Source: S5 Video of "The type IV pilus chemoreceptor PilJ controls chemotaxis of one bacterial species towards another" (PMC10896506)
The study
P. aeruginosa moves over surfaces by twitching, extending and retracting type IV pili. The authors delete or alter parts of the Pil-Chp system, a putative chemosensory pathway for the pili, and film single cells alone or with Staphylococcus aureus to test how the pathway affects movement and response to the other species.

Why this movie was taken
It is one of the films of the pilK deletion mutant (ΔpilK), here in monoculture, with no S. aureus. PilK is the enzyme predicted to add methyl groups to PilJ, the pathway's putative receptor. Live cells lie between a glass coverslip and a nutrient agarose pad, seen in phase contrast with a 100× oil objective; bacteria appear dark and there is no fluorescent marker. Single panel. Images were taken every 1 s and every 40th is shown, so frames are about 40 s apart. The printed clock (h:min:s, time after inoculation) runs from 3:00:00 to 6:00:01. Scale bar 10 µm.

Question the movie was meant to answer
How do P. aeruginosa cells lacking PilK grow, arrange themselves and move, if at all, on a surface without another species present?

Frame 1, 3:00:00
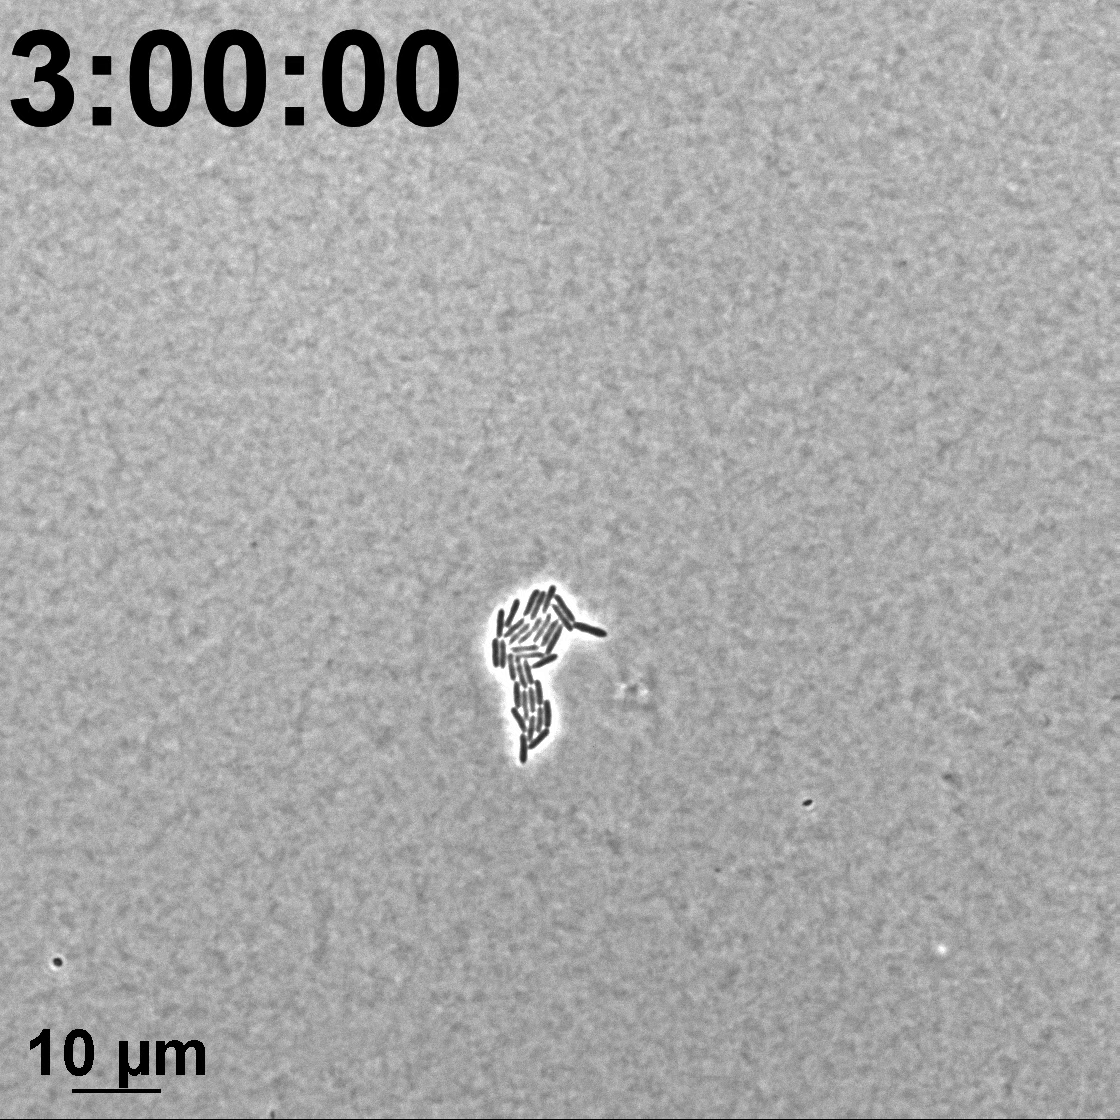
These *P. aeruginosa* rods are growing as a small clonal-looking raft, held in a thin layer between glass and nutrient agarose. Type IV pili are their surface motors: in work on this species, PilB drives pilin assembly at the cell poles, the filament sticks to a surface or neighbour, and PilT-powered retraction drags the cell along. The Pil-Chp system tunes this activity. PilJ signals to the kinase ChpA, which acts through the response regulators PilG and PilH and influences cAMP. PilK is predicted to methylate PilJ and ChpB to remove the methyl groups, setting receptor sensitivity (PMC12632253). Without PilK that adjustment should be lost, and the movie tests whether cells alone still grow, stay together or twitch away.

At three hours, about 35 cells, each about 3 µm long, lie flat in one layer. If one cell founded the group, that is about five divisions. The rods pack side by side in a broad cluster that continues into a narrow file, as expected when daughters elongate and push past one another, though earlier twitching could also have stretched the group. One rod juts outward, touching the raft only by its pole. No separate cells lie nearby, so dispersal has not visibly begun; a single frame cannot show whether pili are pulling.

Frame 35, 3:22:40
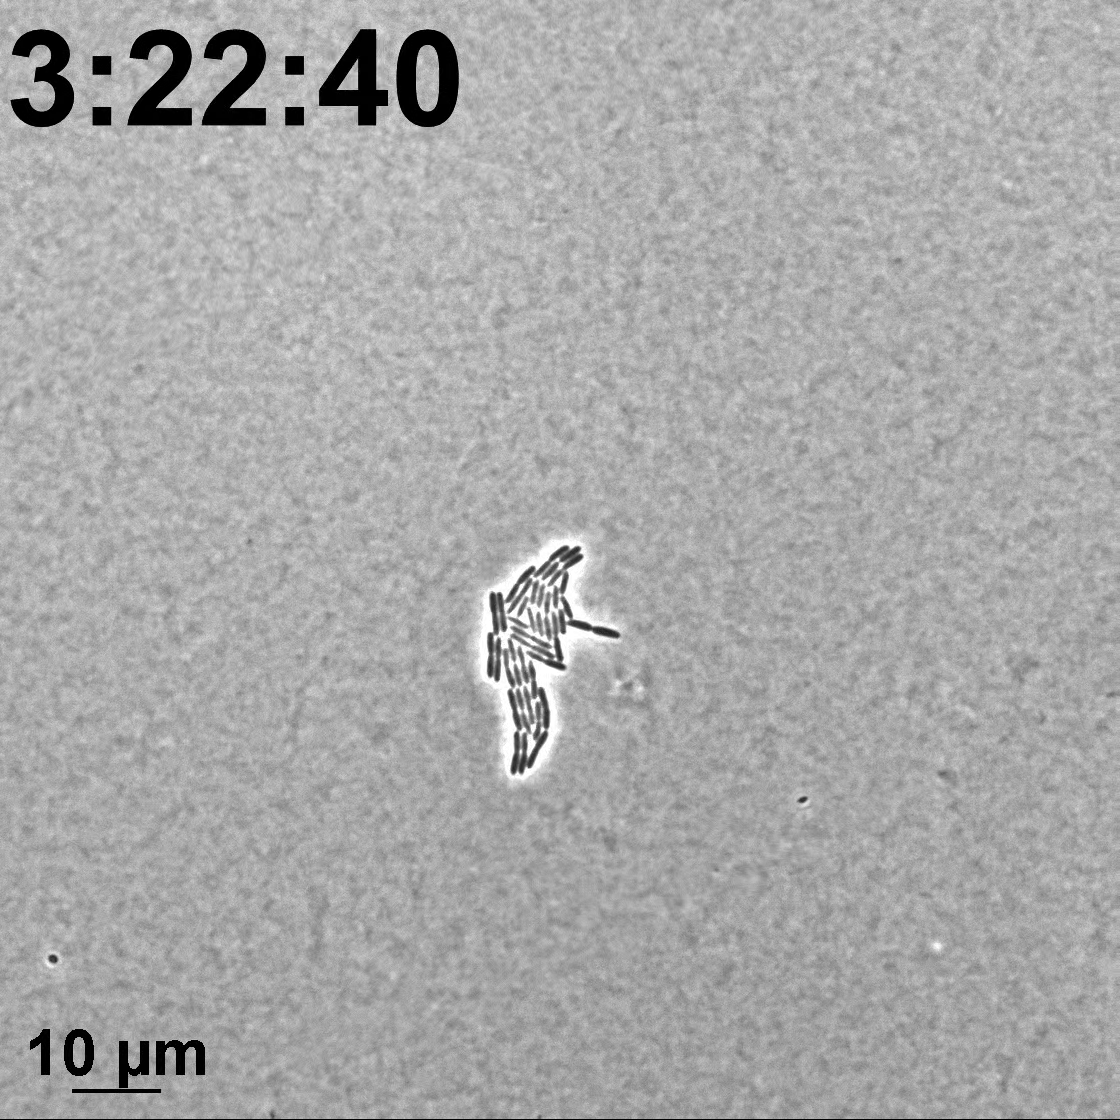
The ΔpilK cells keep elongating and dividing, and growth rather than travel appears to account for most of the raft's expansion. The outward-jutting rod gives the clearest case: it has lengthened from about 4 to 6 µm and now has a constriction near its middle, so it has divided or nearly so, leaving two daughters end to end. The whole raft has lengthened from roughly 20 to 25 µm, with clearly more cells.

The cells also realign. Rods at the upper tip gather into a parallel bundle that advances about 5 µm, while cells in the middle of the raft swing to a different angle. The tip moves gradually, averaging roughly 0.2 µm per minute, far slower than the twitching reported for single wild-type cells. Elongating cells that push and buckle confined neighbours probably explain this, though weak pilus pulls between cells could contribute. No cell leaves the raft, so losing PilK spares growth but dispersal has not yet appeared; without a wild-type comparison, that cannot be blamed on the mutation.

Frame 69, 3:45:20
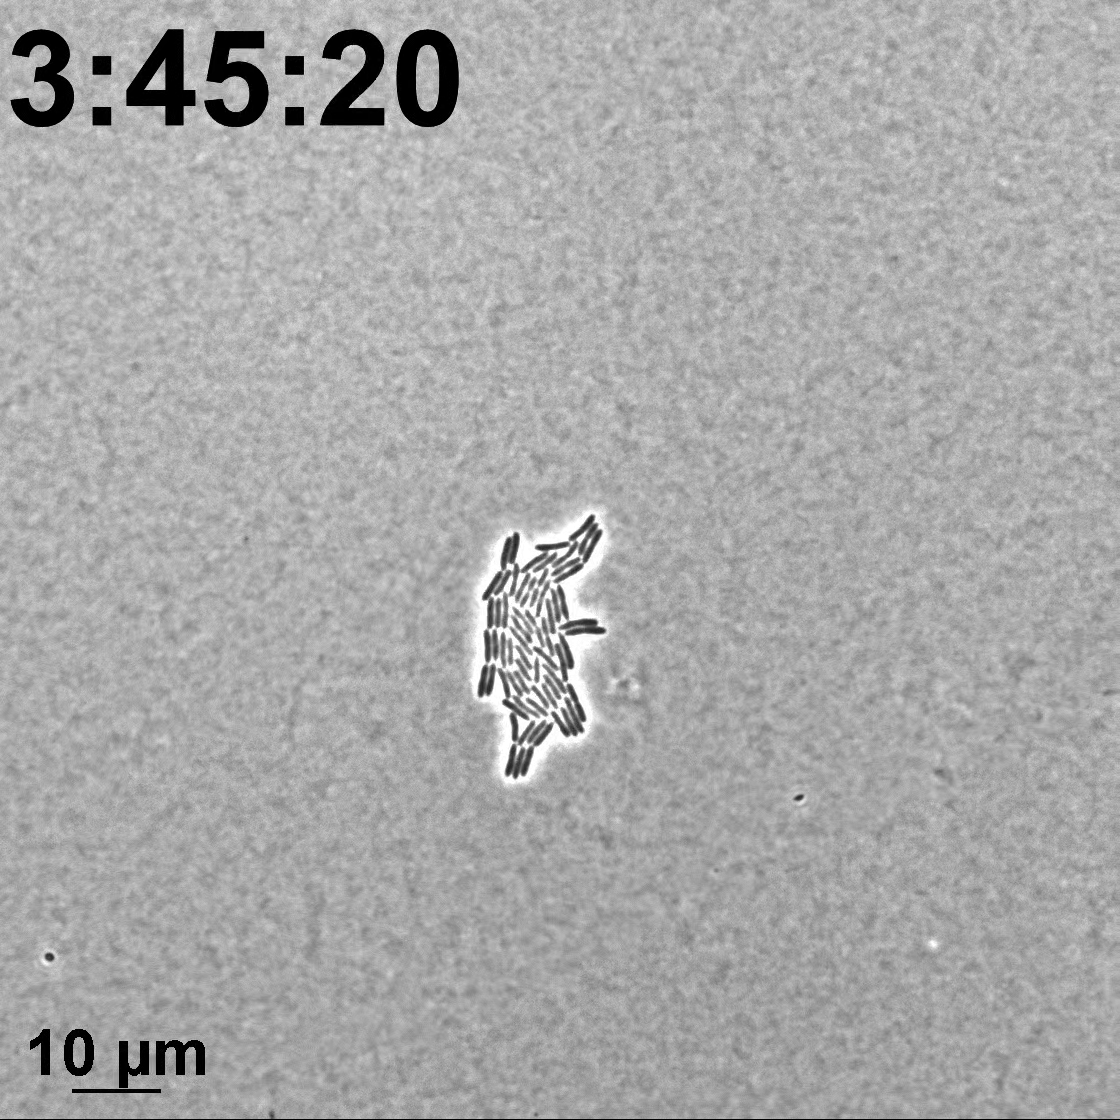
The ΔpilK cells keep multiplying as a cohesive raft, but some now shift far faster than elongation alone can explain. The outward-jutting daughters, end to end earlier, have folded side by side, drawing the outer pole back by about 1.5 µm. Outward growth pressure would not pull a free-ended cell inward; adhesion, capillary forces in the thin film, or weak pilus retraction could.

Along the lower file, cells splay into a thicker cluster with a new parallel bundle on its flank, while the file's far tip hardly moves. Elongating cells under end-to-end compression probably buckle sideways there. The fastest move comes late: a pair at the upper end of the opposite flank swings up and slides out by roughly 3 to 4 µm between 3:42:00 and 3:43:20, then holds still. That is more than ten times the tip's earlier average, and a burst rather than a steady climb. It leaves more room for pilus activity than I allowed before, though sudden release of growth pressure also fits. No cell separates, so this is local rearrangement, not dispersal.

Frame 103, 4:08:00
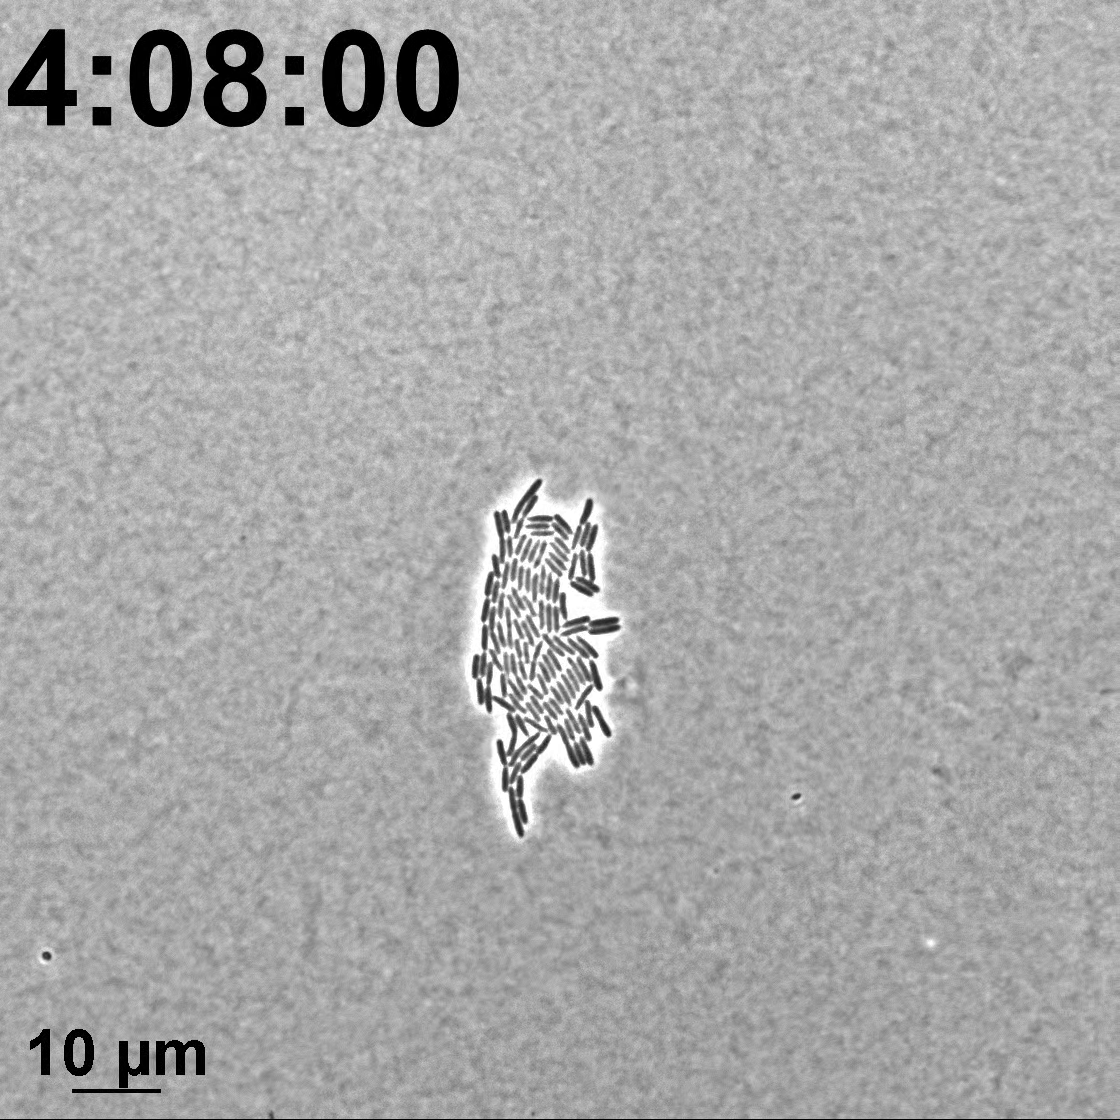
The ΔpilK raft keeps growing and spreading as one connected group, lengthening from about 30 to 40 µm with clearly more cells. The jutting pair has apparently divided again: there are now outer and inner cells, and the outer poles have moved about 1.5 µm outward, as elongation predicts.

The edges move in bursts. The advancing pair at the upper end gains about 5 µm in 11 minutes, then nearly stalls. Cells linking the neighbouring arm to the raft turn crosswise while the arm bends into a flap along the flank, its far tip almost still, which suits buckling of growing, anchored cells. The lower tip creeps about 4 µm in 21 minutes, then jumps about 2.5 µm between 4:06:00 and 4:06:40 as its side-by-side rods slide past one another into a slender file, and stops; the adjacent flank also splays.

That jump averages at least 0.06 µm per second, while a 3 µm cell doubling in about 36 minutes lengthens only some 0.06 µm per minute. Pilus pulling or suddenly released growth stress could drive it, but no cell travels away.

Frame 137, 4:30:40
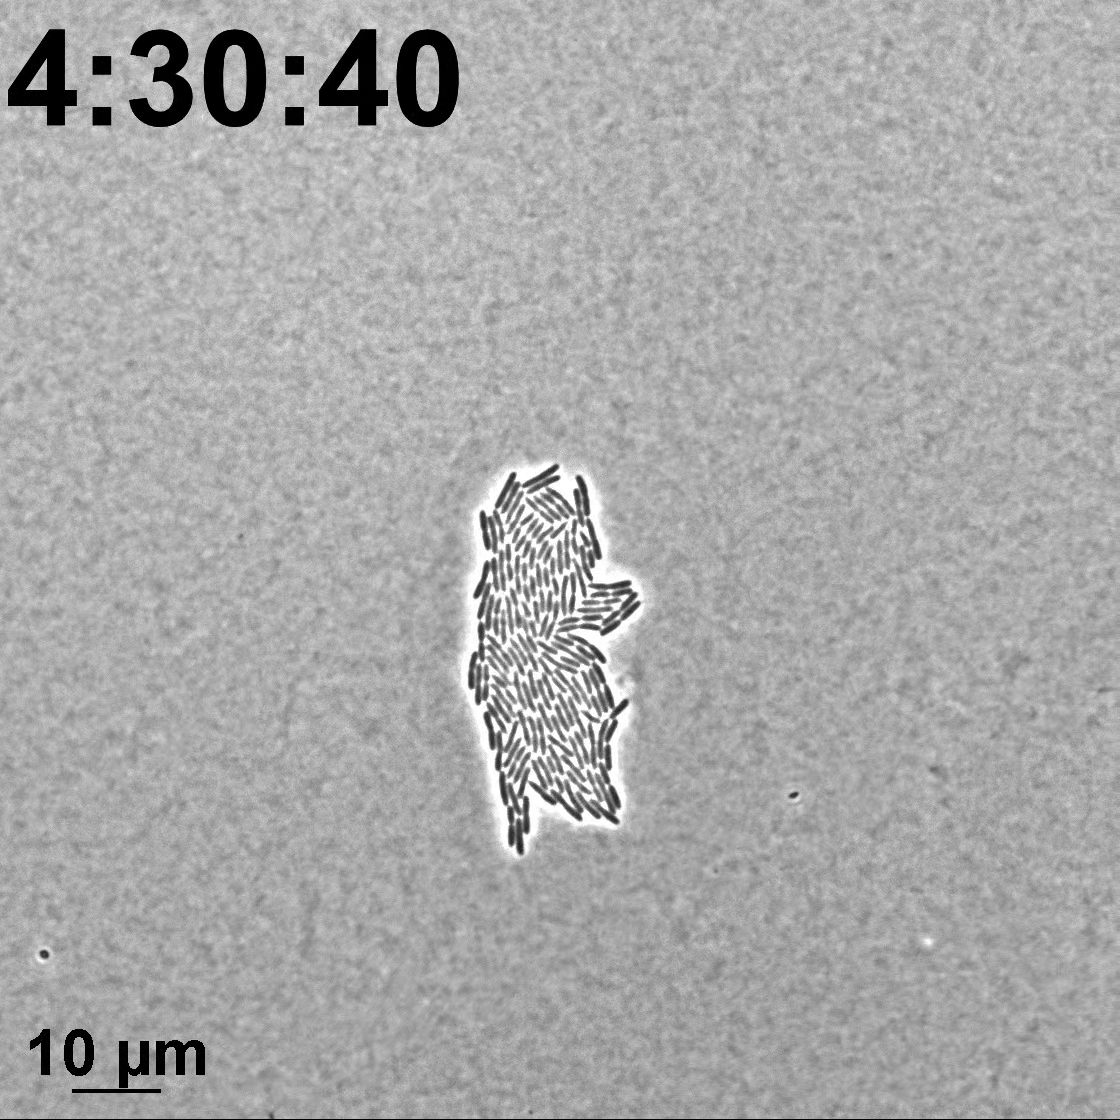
The ΔpilK cells now put much of their growth into closing the raft's gaps. They add clearly more cells, but the raft lengthens only about 10%, from 40 to 44 µm. The flap along the upper flank merges with the main body by 4:19. Nearby rods swing in beside the jutting pair, turning it into a parallel bundle that reaches roughly 2.5 µm farther out. Elongating cells probably push into these low-resistance spaces, while adhesion or capillary forces in the thin film keep neighbours together.

Movement at the lower end is again uneven: the flank bundle advances about 3 µm in the first four minutes, then takes some 18 minutes to cover a similar distance, while the file's tip gains about 1 µm and nearly stalls. Between 4:26:40 and 4:30:40, crosswise cells in the notch give way to slanted, aligned rods. Such brief slips favour released growth stress over sustained twitching, though short pilus pulls remain possible. No cell leaves the raft.

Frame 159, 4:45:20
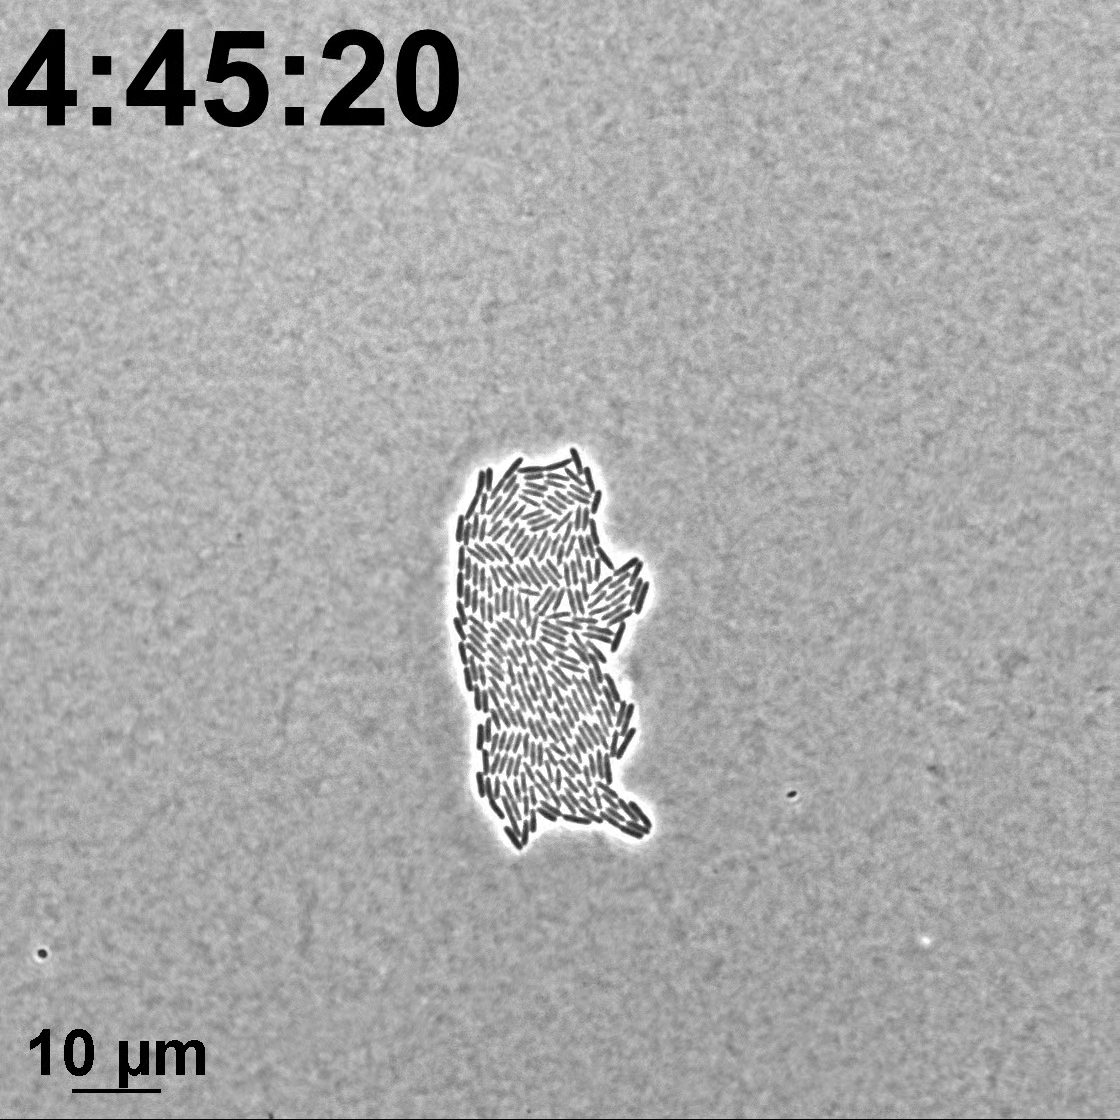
The ΔpilK raft now widens instead of lengthening: its length stays near 44 µm while the upper body broadens from roughly 12 to 15 µm. Many upper cells that lay along the raft's long axis now lie crosswise or slanted, so their elongation probably pushes the sides outward. Ordered patches meeting at steep angles suit growth-driven buckling in a confined layer.

The lower file stalls as its flank fills in. At the opposite lower corner, the bundle creeps about 1 µm in ten minutes, gains roughly 2 µm between 4:40:40 and 4:42:40, then nearly stops, left as an outward spur. The jutting bundle pivots toward the upper end, mainly from 4:35:20 to 4:40:40, as rods fan out beneath it; wedging by those growing cells is a likely cause.

Pilus pulls remain possible, but single pili elsewhere retract around 0.5–1 µm per second, far faster than these collective shifts. No cell disperses.

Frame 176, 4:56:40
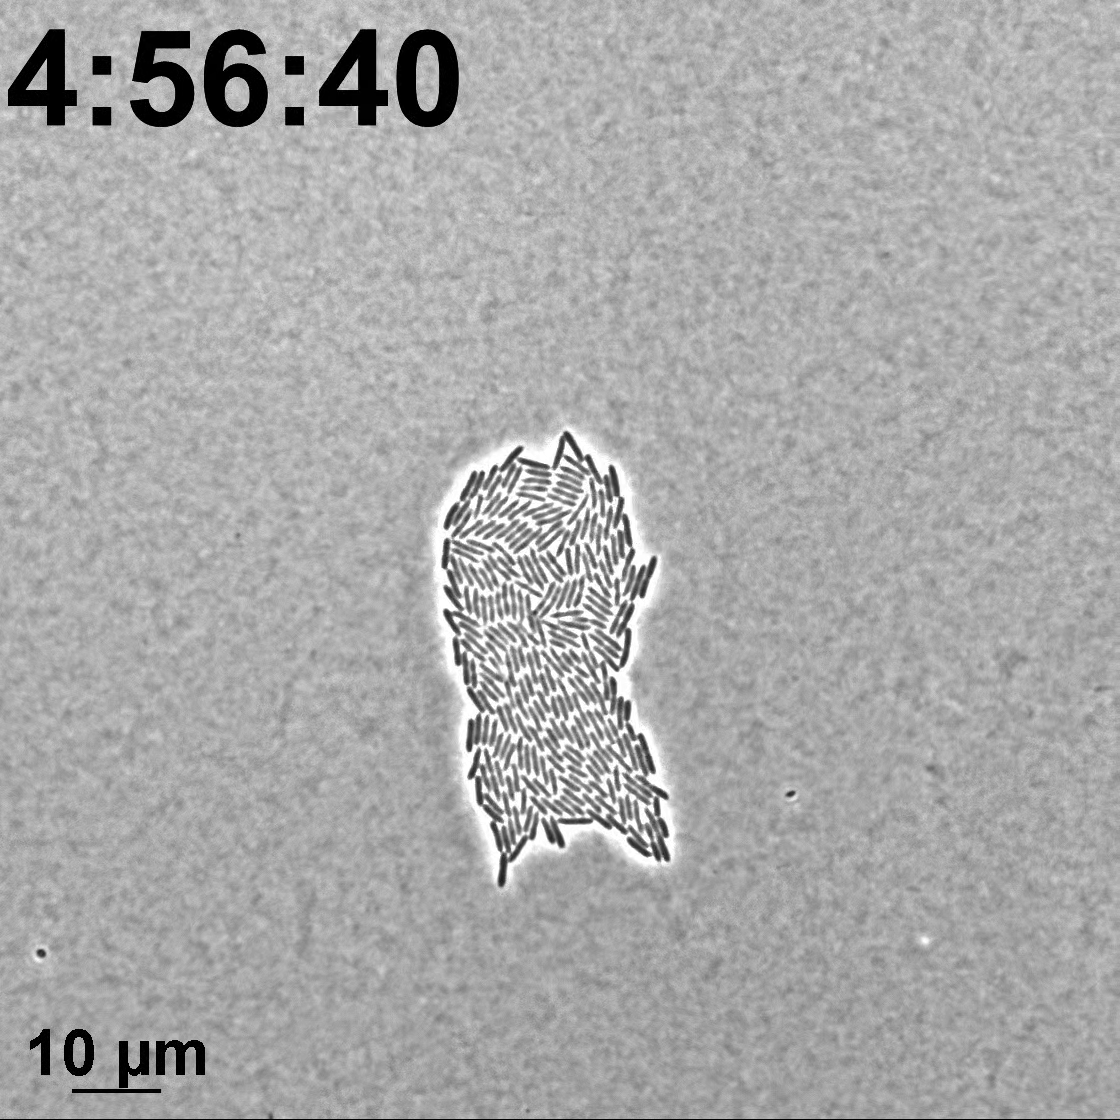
The ΔpilK raft relaxes growth pressure through its edges, first by filling indentations, then by pushing rods outward at the ends. The notch above the jutting bundle closes mostly within two minutes, by 4:47:20, as upper-flank rods swing outward and absorb the bundle; the notch above the lower spur fills by about 4:49:20. The spur's rods then turn from sideways-pointing to nearly lengthwise. The upper body broadens from about 15 to 20 µm, while the waist, where rods remain aligned obliquely, barely widens.

The opposite lower tip, stalled until about 4:50:40, gains roughly 3 µm in four minutes and nearly stops, leaving one rod attached only by its pole. At the upper end, a rod lying across the edge tilts outward into a peak. Crowded neighbours levering edge cells free probably drive both, though pilus pulling at the lower tip cannot be excluded. With no cell detaching, growth still spreads the raft without dispersal.

